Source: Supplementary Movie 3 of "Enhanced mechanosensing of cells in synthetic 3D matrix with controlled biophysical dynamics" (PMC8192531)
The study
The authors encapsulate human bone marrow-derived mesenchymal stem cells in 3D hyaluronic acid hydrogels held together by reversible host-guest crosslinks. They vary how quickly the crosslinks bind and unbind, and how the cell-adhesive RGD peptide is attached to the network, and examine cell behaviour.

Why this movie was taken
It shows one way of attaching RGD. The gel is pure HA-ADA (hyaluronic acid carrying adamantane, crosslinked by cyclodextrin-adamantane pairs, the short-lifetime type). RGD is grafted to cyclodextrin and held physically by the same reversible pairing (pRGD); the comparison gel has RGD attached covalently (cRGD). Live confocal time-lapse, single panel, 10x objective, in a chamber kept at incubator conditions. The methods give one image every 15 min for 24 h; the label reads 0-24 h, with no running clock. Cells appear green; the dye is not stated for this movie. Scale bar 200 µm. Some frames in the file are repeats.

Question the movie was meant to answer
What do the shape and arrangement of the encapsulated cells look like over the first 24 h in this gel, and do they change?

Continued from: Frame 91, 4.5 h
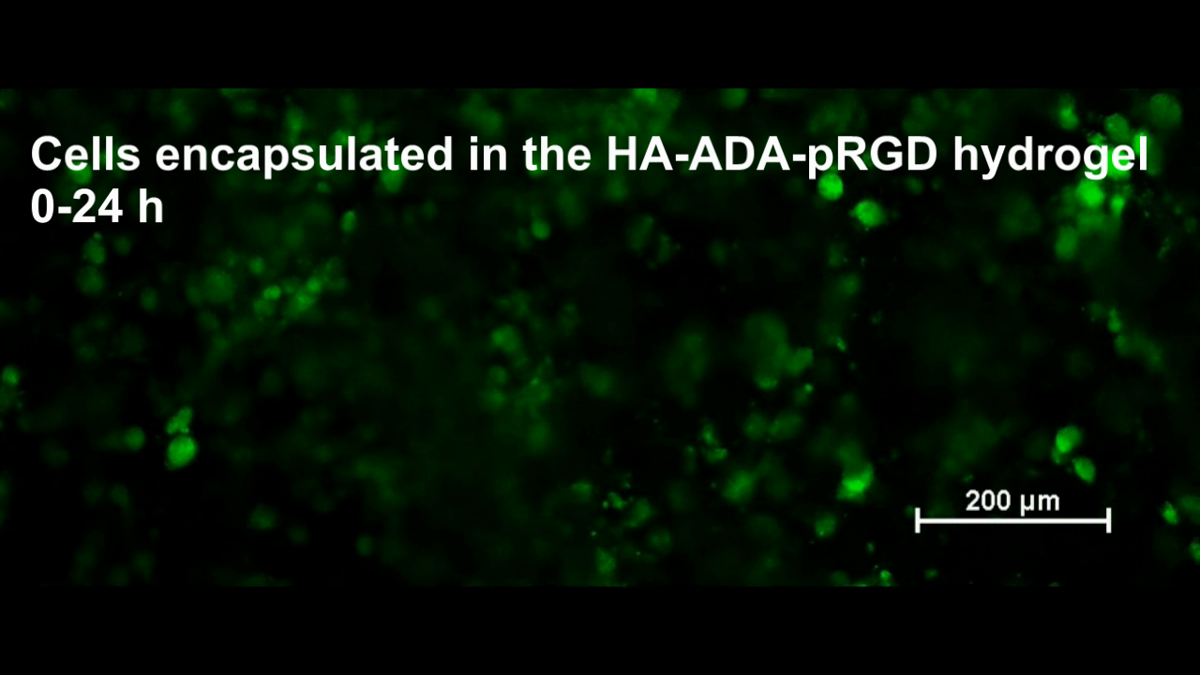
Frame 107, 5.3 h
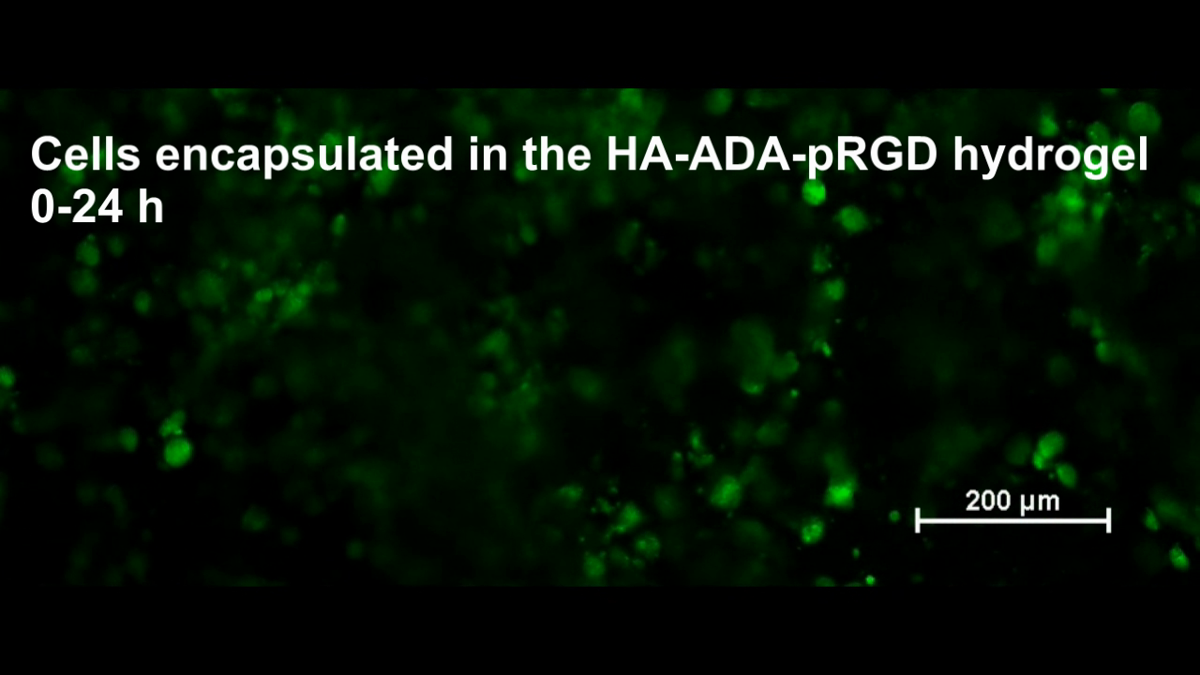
The gel is still carrying its mesenchymal stem cells inward, and its creep has stopped slowing. The far-side pair moves about 16-19 µm while cells at the slow side move about 5-6 µm, and the far-side steps rise slightly toward the end, from about 5.5 to 7.5 µm. The relaxation I inferred at 4.5 h is therefore incomplete.

The shortening, roughly 1-1.5%, is spread evenly from the slow side to the far side, with almost none across that axis. An even gradient that carries isolated cells, groups and fragments alike suits a whole network yielding together better than a few cells pulling on their surroundings.

The aggregate and the pair keep their internal spacing. The aggregate dims while other round cells sharpen, probably through shifts in depth. A small body against the pair's upper cell stands out more, but it was already present and has not lengthened, so it is not evidence of spreading. pRGD still has no visible effect on cell shape.

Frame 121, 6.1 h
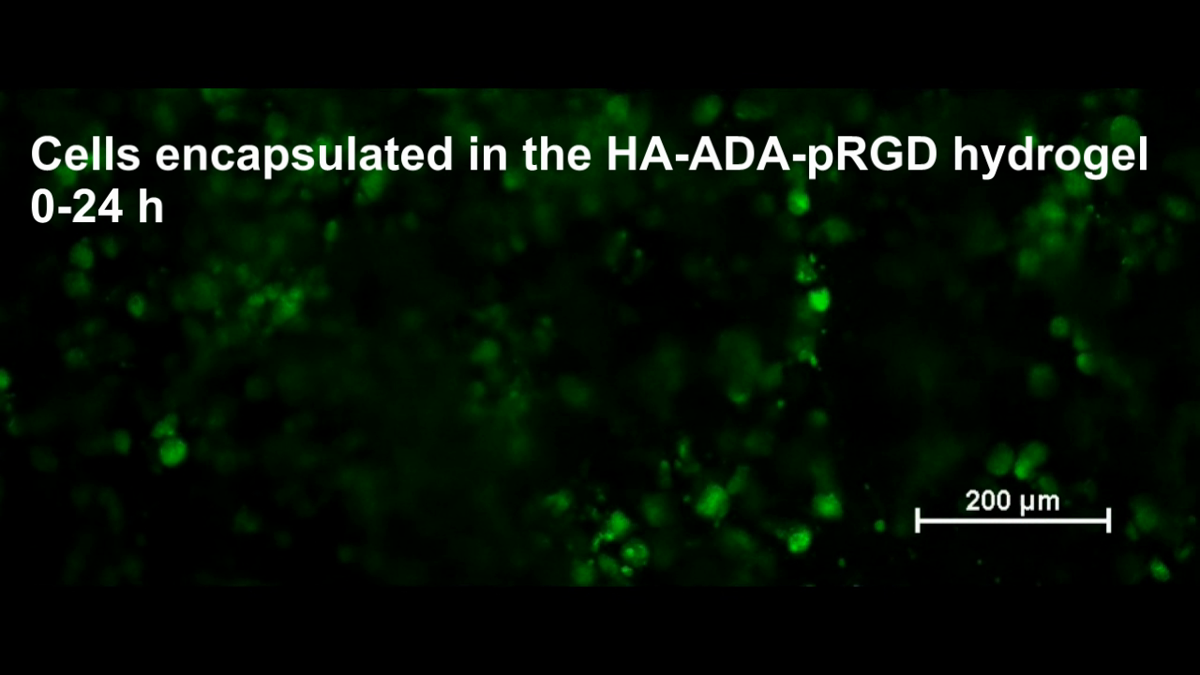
The gel is still deforming and carrying its mesenchymal stem cells, with no sign that its creep is dying away. Cells at the slow side move about 6 µm, those near the middle about 14 µm and those at the far side about 22 µm, and the matrix shortens by roughly 1.5% along the main axis, evenly across the field.

Late in the interval the sideways motion surges: far-side cells shift about 9 µm sideways in a single step, against 2 µm in the steps before, while slow-side cells shift little more than 1 µm. The network sheared or rotated in the same sense during the first two hours, so this is a renewed burst of that motion. Cells, groups and fragments turn together, which points to the network yielding, not to cells choosing a path. For the first time a slight shortening across the main axis, about 0.6%, can also be measured.

The far-side pair and the column of round cells keep their spacing. Several cells and a granular cluster sharpen while the aggregate blurs, so the gel probably also shifted in depth. No cell visibly extends protrusions; six hours with pRGD have still not produced spreading.

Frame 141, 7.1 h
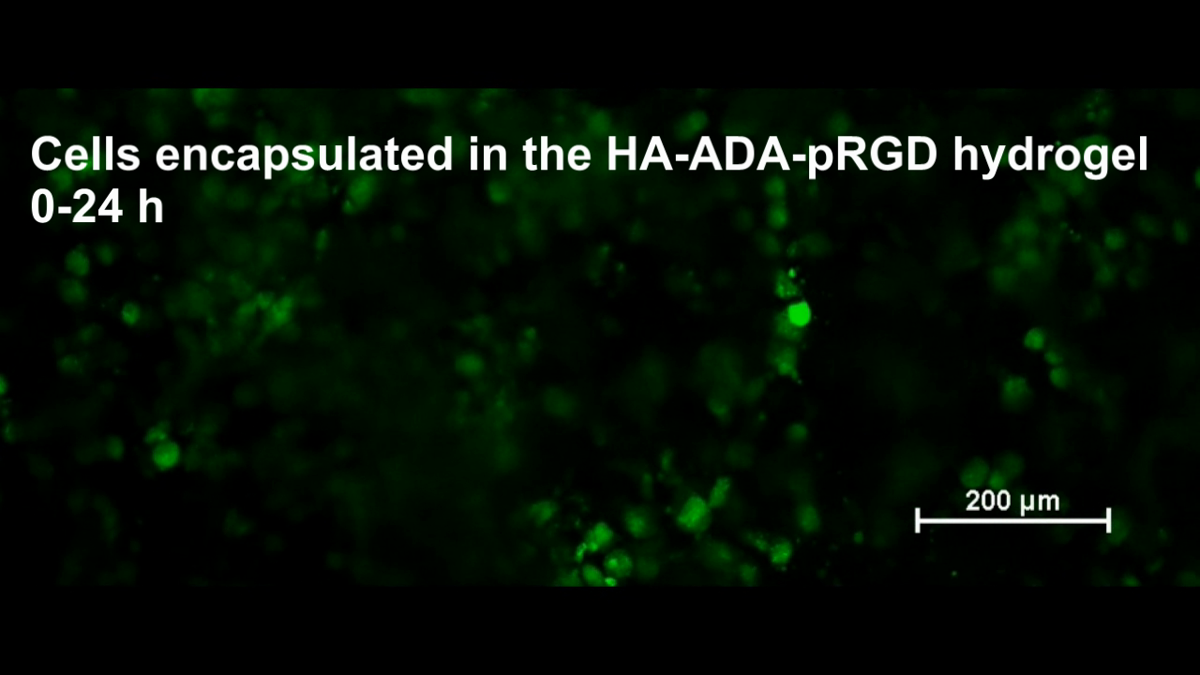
The gel is still creeping and carrying its mesenchymal stem cells inward. Slow-side cells move about 7-12 µm, middle cells 20-25 µm and far-side cells near 30 µm, shortening the matrix by roughly 2% along the main axis and about 1% across it. The sideways turn continues and now reaches slow-side cells, but fades toward the end while the inward movement persists. That fits a passing shear in a network whose short-lived crosslinks are still yielding.

Cells also shift in depth: far-side cells and the lowest cells of the middle region dim, while one round column cell brightens strongly and dim neighbours beneath it become visible.

Two bodies now depart from a smooth sphere. Beside a large round cell, a blurred body sharpens into a blunt rod about 30-40 µm long whose outline was already there. Near the far-side chain of cells, a round cell gains several small lobes along one edge, and a faint spur about 20 µm long appears beside them. The lobes could be blebs and the spur a short protrusion, but the cell sharpens at the same time, so surface detail and a thin neighbour entering focus are as likely. Only lengthening would support spreading. Other cells stay rounded, so pRGD engagement remains undemonstrated.

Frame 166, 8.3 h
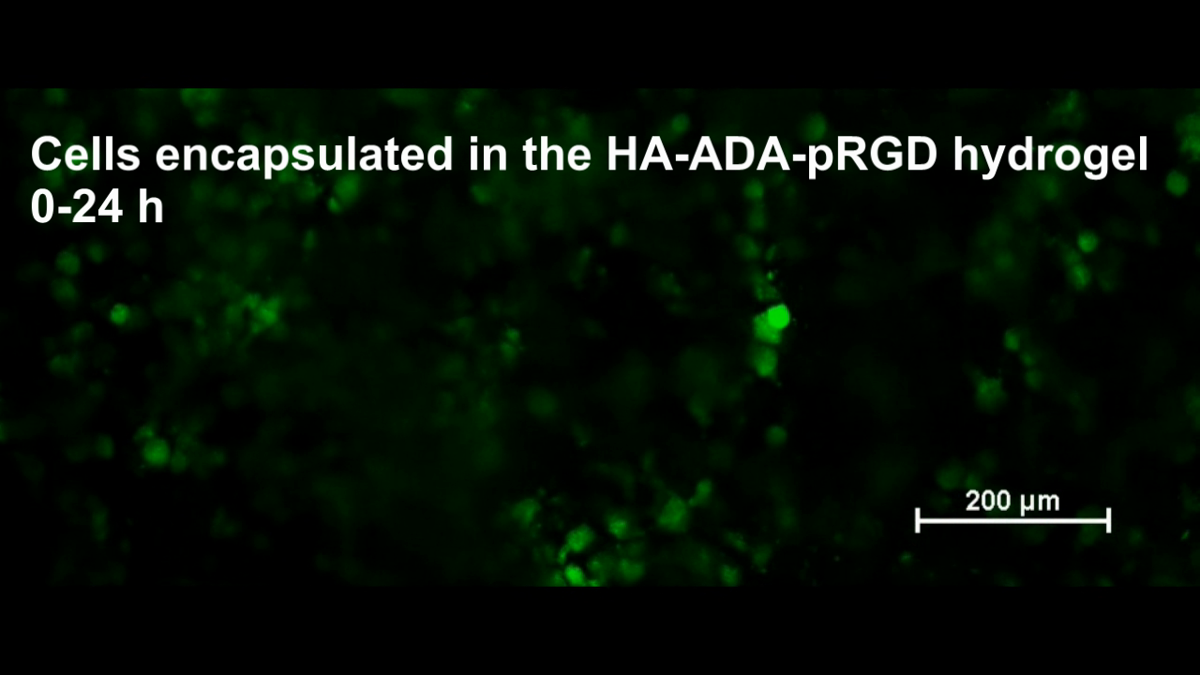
The gel is still creeping and carrying its mesenchymal stem cells inward, but more slowly than at 7.1 h. Slow-side cells move about 11-12 µm, middle cells 18-20 µm and far-side cells 24-27 µm, shortening the matrix by roughly 1.5% along the main axis. The steps fall steadily, from about 5 to 2.6 µm in the middle region and from 7.5 to under 4 µm at the far side, so stress in the reversible network is probably relaxing. The sideways turn has essentially stopped, supporting a passing shear.

The rod beside the large cell has not lengthened; it looks shorter and dimmer while keeping its place, which weakens the protrusion reading and favours a neighbour leaving focus. The spur on the lobed far-side cell brightens and persists but stays about 20 µm long, so a held, short process or an adjoining body fits better than a cell that is spreading.

In the column, the cells beneath the brightest one brighten together, and the lowest keeps a short tail that does not extend. Their spacing hardly changes, so they are probably coming into focus rather than newly clustering. Any pRGD-integrin binding still produces no progressive spreading.

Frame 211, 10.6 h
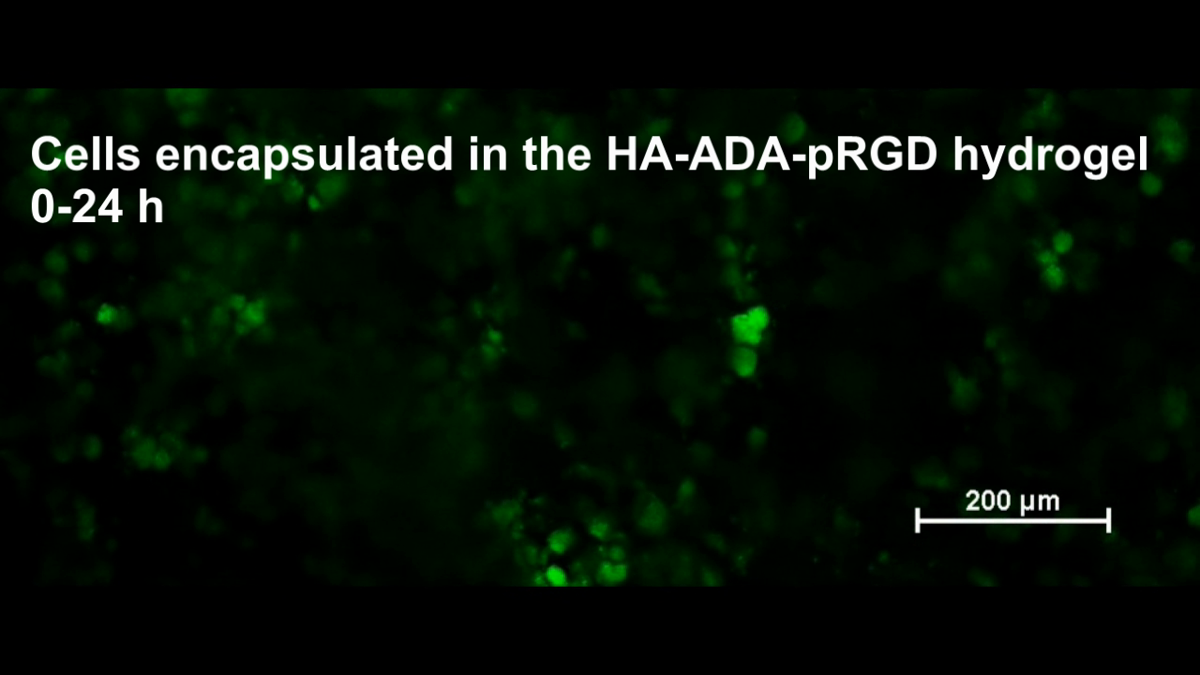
The gel is still carrying its mesenchymal stem cells inward, but at roughly half the pace per hour of the last interval. Over 2.3 h, slow-side cells move about 12-15 µm, the central column about 20-22 µm and far-side cells about 26 µm, shortening the matrix by only about 1%. This strengthens the case that stress is dissipating as short-lived crosslinks rearrange. The steps remain fairly steady, so the gel has not come to rest.

The column's second cell sharpens into a granular, lobed body beside the brightest cell, and a third body becomes distinct beside the far-side pair. Neighbour spacing stays about the same in both, favouring a depth shift that reveals existing contacts over new aggregation. The column's lowest cell looks rounder and its short tail is fainter, while the large cell below and its narrow neighbour dim together without lengthening. One slow-side cell becomes smaller and rougher, possibly through focus or blebbing. After more than ten hours, pRGD still produces no visible spreading.

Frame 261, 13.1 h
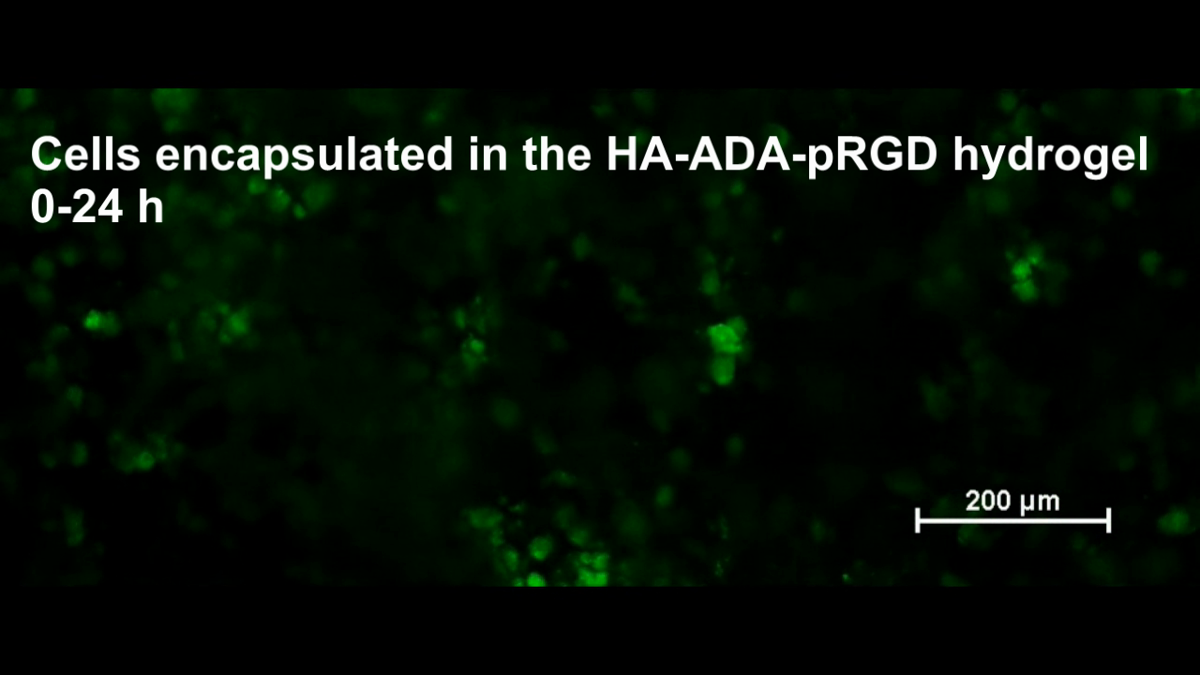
The gel is still shortening around its mesenchymal stem cells, and now in both in-plane directions. Slow-side cells move about 14 µm, the column 22 µm and far-side cells 30 µm; the matrix shortens by about 1.5% along the main axis and by about 2% across it, where it had barely changed in the previous interval. Steps shrink to 1-2 µm by about 12.7 h, and then middle and far-side cells shift sideways by about 8-10 µm, more than slow-side cells, resembling the earlier shear. The relaxation I favoured at 10.6 h is therefore interrupted by another burst of yielding, and the two-directional shortening makes water loss or settling with compaction more plausible here than a simple slide.

The column may be compacting too. Its bright upper bodies lose their smooth, separate outlines and form a rough mass, while the lower cell becomes squarer and sits slightly closer. Bulk contraction of 2% would bring such neighbours less than 1 µm nearer, so cadherin-based cell-cell adhesion is a possible cause; a change of focus, squeezing or blebbing could look similar. The far-side group also looks more lobed, but keeps its overall length. No cell extends a lengthening protrusion, so pRGD-supported spreading remains absent.

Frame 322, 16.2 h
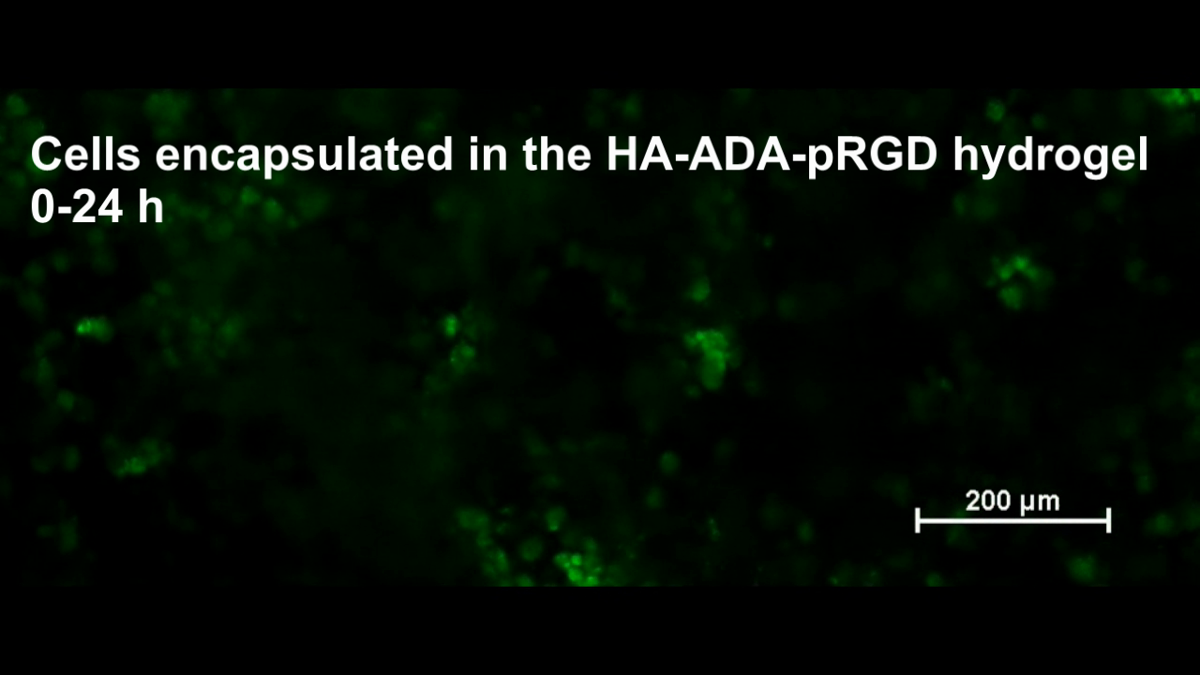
The gel's inward creep along the main axis is nearly over, but the network keeps shortening across it. Over 3.1 h, slow-side mesenchymal stem cells move about 10 µm and middle and far-side cells about 12-14 µm. Shortening is only about 0.6% along the main axis but again about 2% across it, spread through the interval. Most of the displacement falls in the first hour, as the sideways burst seen at 13.1 h dies away. Stress along the first axis has probably dissipated through crosslink exchange, while water loss or settling may still be drawing the gel in the other direction.

The clusters now change beyond simple transport. The column's upper mass broadens from about 40 to 50 µm, with a rough lobe emerging on one side, while a round cell just above it keeps its shape. The column hardly shortens, so the compaction I suggested at 13.1 h is not supported. Blebbing, cells rearranging against one another or material entering focus could explain the lobe; it is not a clear protrusion. The far-side group now looks like a rounded rosette of small lobes, perhaps cells gathering through cell-cell adhesion, though a depth shift could reveal the same arrangement. Isolated cells remain round, so pRGD-supported spreading is still absent.

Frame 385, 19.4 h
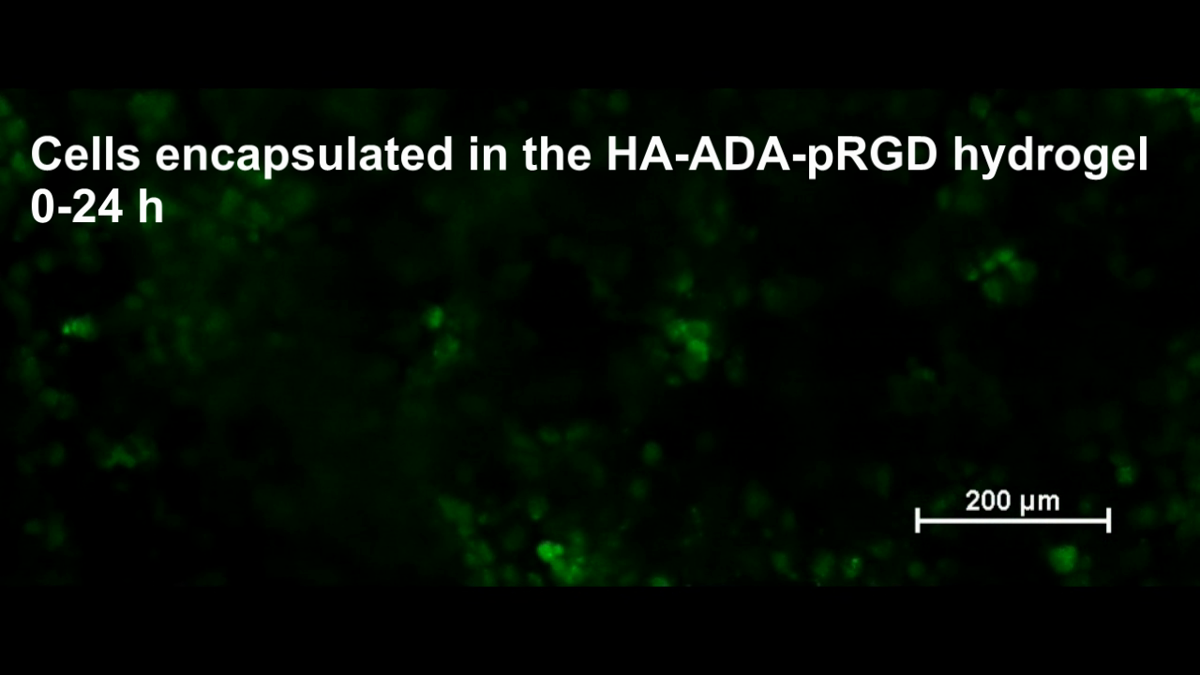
The gel's creep picks up again, so the slowing at 16.2 h was another temporary one. Slow-side mesenchymal stem cells move about 12-14 µm, middle cells 17-20 µm and far-side cells 18-22 µm, about half of it between 16.7 and 17.7 h. The sideways part, up to 10 µm and smaller on the slow side, now runs opposite to the shifts at 6-7 and 13 h. The matrix shortens by about 0.5% along the main axis and 1.5% across it. Such stop-and-go shear, with a change of sense, probably reflects the reversible network yielding unevenly under leftover stress; crawling cells would not be expected to reverse together.

The column's mass resolves into several rounded lobes with dark gaps between them, and the far-side rosette opens into an arc above a separate round body. Neither gets clearly tighter, which favours loosely touching cells, or cells shifting in depth, over active compaction. Above the lowest cluster, a ring of blurred oval bodies, some about 30-45 µm long, comes into focus. They may be elongated cells or touching pairs seen together, and none is seen to lengthen. Isolated cells stay round, without protrusions, consistent with pRGD giving integrins too little stable resistance for spreading, though adhesion itself is not visible here.

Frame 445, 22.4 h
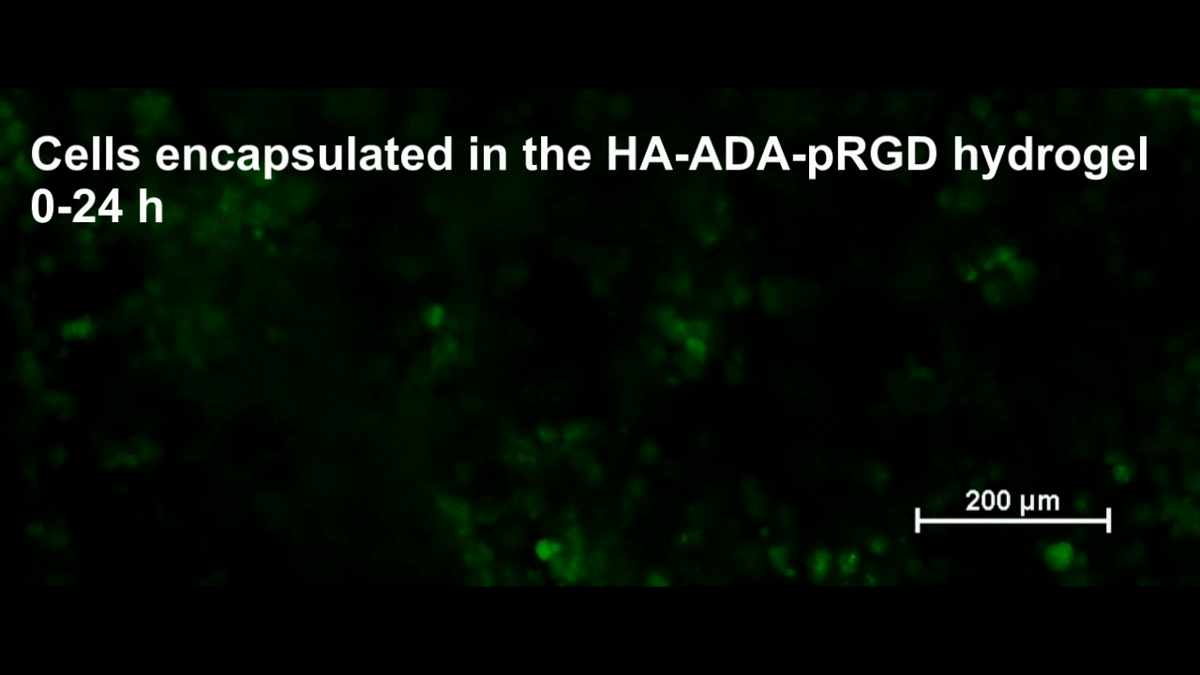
The gel has almost come to rest, with most of its mesenchymal stem cells still round. Over three hours, slow-side cells move no more than about 1-2 µm, the middle ones 2-4 µm and far-side cells about 3-6 µm, so shortening is at most about 0.5%. Movement is essentially nil after about 20.4 h, without the surge seen at 19.4 h. Most of the stress has probably dissipated through crosslink exchange, although earlier pauses ended.

With transport nearly gone, any crawling should be easier to detect, yet neighbours keep their places. The column's lobes dim without tightening, and the far-side arc stays open while the body beneath it fades. Meanwhile, a touching pair below the column and several round cells near the far side sharpen. Such opposite changes favour a small depth shift, perhaps with some bleaching, over cell death or active clustering.

One possible exception appears beside the lowest cluster: from about 20.4 h a small granular body is replaced by a slender, curved one roughly 30 µm long, with a faint strand leading toward a neighbouring round cell. It could be a cell elongating or a process between cells, but it is dim and appears as nearby cells leave focus, so a thin body entering the plane is as likely. No other cell shows clear spreading after 22 h. That fits pRGD slipping under integrin load, but this gel alone cannot separate weak ligand anchorage from a matrix too fluid to resist traction.

